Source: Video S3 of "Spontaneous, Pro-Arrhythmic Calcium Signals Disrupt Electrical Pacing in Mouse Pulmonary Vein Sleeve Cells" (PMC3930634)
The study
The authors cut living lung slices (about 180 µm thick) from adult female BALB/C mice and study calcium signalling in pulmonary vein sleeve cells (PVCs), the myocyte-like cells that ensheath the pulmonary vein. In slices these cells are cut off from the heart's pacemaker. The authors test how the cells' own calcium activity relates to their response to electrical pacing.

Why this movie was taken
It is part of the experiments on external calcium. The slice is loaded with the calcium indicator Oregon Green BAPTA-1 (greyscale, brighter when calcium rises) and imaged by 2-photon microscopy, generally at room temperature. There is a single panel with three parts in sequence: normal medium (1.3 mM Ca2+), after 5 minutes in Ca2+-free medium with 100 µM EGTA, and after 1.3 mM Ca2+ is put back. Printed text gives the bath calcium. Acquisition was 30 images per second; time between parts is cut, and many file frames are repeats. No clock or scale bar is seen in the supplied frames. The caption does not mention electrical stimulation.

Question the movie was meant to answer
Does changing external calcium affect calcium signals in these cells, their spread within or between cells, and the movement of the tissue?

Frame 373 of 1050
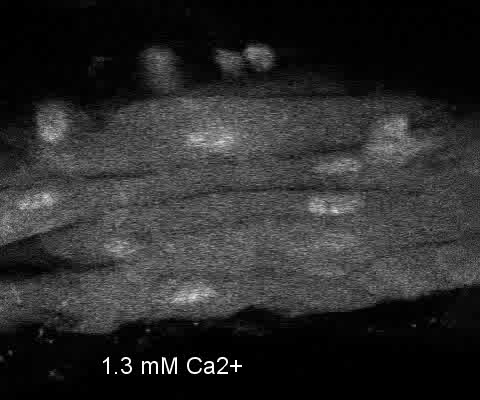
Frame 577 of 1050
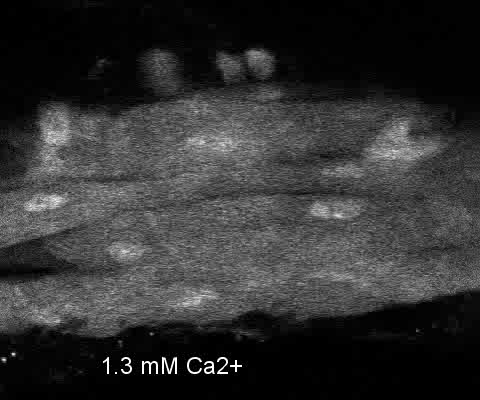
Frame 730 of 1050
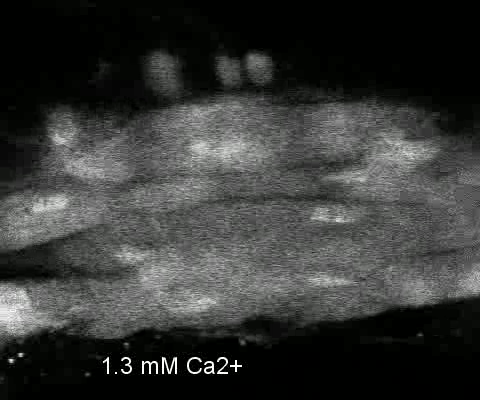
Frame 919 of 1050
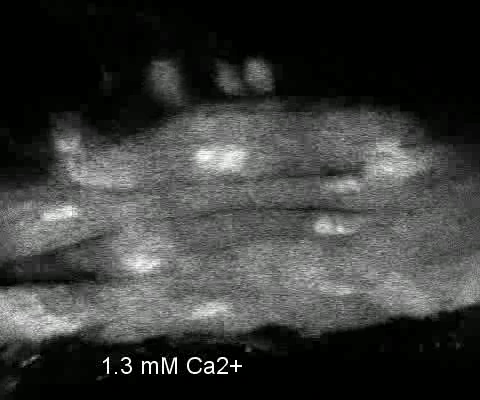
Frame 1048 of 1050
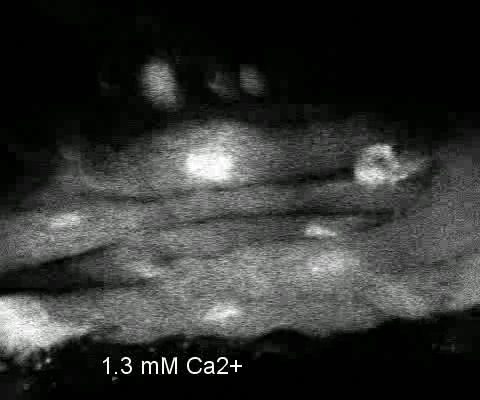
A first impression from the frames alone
Marginal cell overshoots: resting calcium climbs, flares quicken, then its signal no longer returns to its early level. The cell's resting signal creeps up from about 350, flares begin near 521, and intervals shorten from about 19 to about 10 frames. In the kymograph the flares become crowded late while the signal between them keeps brightening. Known biology: a fuller store shortens the delay to the next spontaneous release, and frequent release raises diastolic calcium. Inference: rate may be approaching a limit set by release recovery while calcium influx still exceeds export, a form of overload like the cardiac calcium paradox. Sodium gained during calcium-free exposure, driving reverse sodium-calcium exchange, is one candidate. Tissue moving into the focal plane may add brightness.

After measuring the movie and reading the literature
Calcium builds between faster waves after calcium returns
When calcium is given back to lung-vein muscle cells, one cell at the edge starts pulsing, pulses faster and ends up brighter between pulses; the paper already reports this behaviour, and part of the brightening here comes from tissue drifting through focus.

Pulmonary vein sleeve cells cycle calcium on their own. Removing bath calcium silences them; giving it back does not simply restore the old rhythm. The first reader saw one cell on the lower left margin climb, quicken, and stop returning to its early level.

For that one cell the pixels agree. It is flat without calcium, climbs slowly from about frame 250-350 and gives its first whole-cell flare at 523. Intervals shorten from about 19 to 10 frames, with no significant shortening after 800; troughs double from 87 to 177 while peaks level off near 213. The quiet time between flares falls from 6.0 to 2.7 frames at steady flare width, and shorter intervals go with higher troughs (rho -0.62, 40 flares). So flares increasingly start before the previous one has cleared.

The rest of the field agrees only in part. Intervals shorten in 67 of 87 tracked patches. Troughs rise in 60 but fall in 16; quickening with a trough rise above 10% occurs in 43 of 87; the late loss of amplitude relative to trough, strong in the marginal cell, occurs in only 26. I therefore claim quickening for most of the field, and the overshoot for this cell alone.

Not all of the brightening is calcium. The tissue moves down by about 29 pixels, a granule beside the cell fades in from about frame 360, blobs above the vein fade out, and the rise is steepest at the margin. Scene brightness also differs across the cut at 150, so the early and late levels cannot be compared strictly. Drift cannot quicken flares or tie interval to trough, but it can exaggerate the climb.

The source paper already states the biology: calcium 'did not have time to recover between wave fronts, so the diastolic Ca2+ level became elevated', with waves in all 12 slices and no return within 15 minutes. Figure 5A, Bii and Ciii plot it and Figure S4 shows crowded waves. Two differences: the paper's mean rate only returns to control, and its transients lengthen, whereas this cell ends faster with unchanged width.

Mechanism is untested here. Overload is a fair label, and more cell calcium speeds release in other PV preparations and a model. Sodium gain with reverse exchange and voltage-gated entry are both open; a recovery limit is unproven.

One residue, a rise before the first flare, is small elsewhere (median 5%, above 20% in 3 of 85 patches), coincides with drift in this cell, and resembles Figure 7Aii. The finding is real, ordinary and already reported.

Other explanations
1. Focus or position change alone (about 10% as sole cause; about 80% as a real contributor). For: rise is far larger at the margin (x=2: 53 to 148; x=60: 60 to 97; x=90: 77 to 86); granule brightens from about 360; 16 of 87 patches dim. Against: cannot shorten intervals in 67 of 87 patches or link interval to trough.
2. Sodium gained in zero calcium drives reverse Na/Ca exchange (about 35% as a major influx route; untested). For: in guinea-pig PV cells the basal rise on sodium loading is reduced by SEA0400 (PMC11354854). Against: in rat heart an exchanger blocker reduced contracture after 3 min but not 5 min of depletion (PMC3527529).
3. Voltage-gated influx (about 45%; untested on re-addition). For: nifedipine lowers spontaneous frequency, and KCl gives rapid waves on a raised baseline.
4. Rate limited by release recovery (about 50%). For: no significant interval trend after 800. Against: 2-frame sampling, short window, and waves from neighbours could set the interval.
5. Saturation or splice: rejected as main cause (1% saturated on average; the only scene jump is at 150).

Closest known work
PMC3930634 (opened, the source; nearest): same movie, same finding, reported and plotted. Left over: this single cell, its timing, and the drift; no new principle.
PMC11354854 (opened, passages): sodium-loaded guinea-pig PV cells; transients 'preceded by a gradual rise in basal Ca2+', basal rise reduced by an exchanger inhibitor. Same sequence, different trigger and species.
PMC6628582 (opened, passages): rat PV cell model; release frequency rises with total cell calcium. Simulation only.
PMC5818479 (opened, passages): rat PV cells; a protocol that raises cell calcium and refills the store raised wave frequency (5.5 to 48.8 per 90 s, from intact and patch-clamped cells respectively).
PMC3527529 (opened, passages): calcium paradox in rat heart; contracture and injury, no wave imaging in the passages read.
PMC5556151 (abstract only): diastolic calcium set by entry-efflux balance in rat ventricular cells.

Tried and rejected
Fixed, edge-tracked and band-maximum ROIs gave the same course. Saturation, splice and bleaching rejected as main causes; the first saturation count included the printed caption and was redone. Field-wide test by optical-flow tracking: quickening general, trough rise mixed, late loss of amplitude/trough not general; flow tracking does not correct depth changes. Overlap test run and positive. Fixed ROIs on other cells showed no clear quickening in one ('mid': 16, 18, 16) and no net gain over pre-removal rate in some.

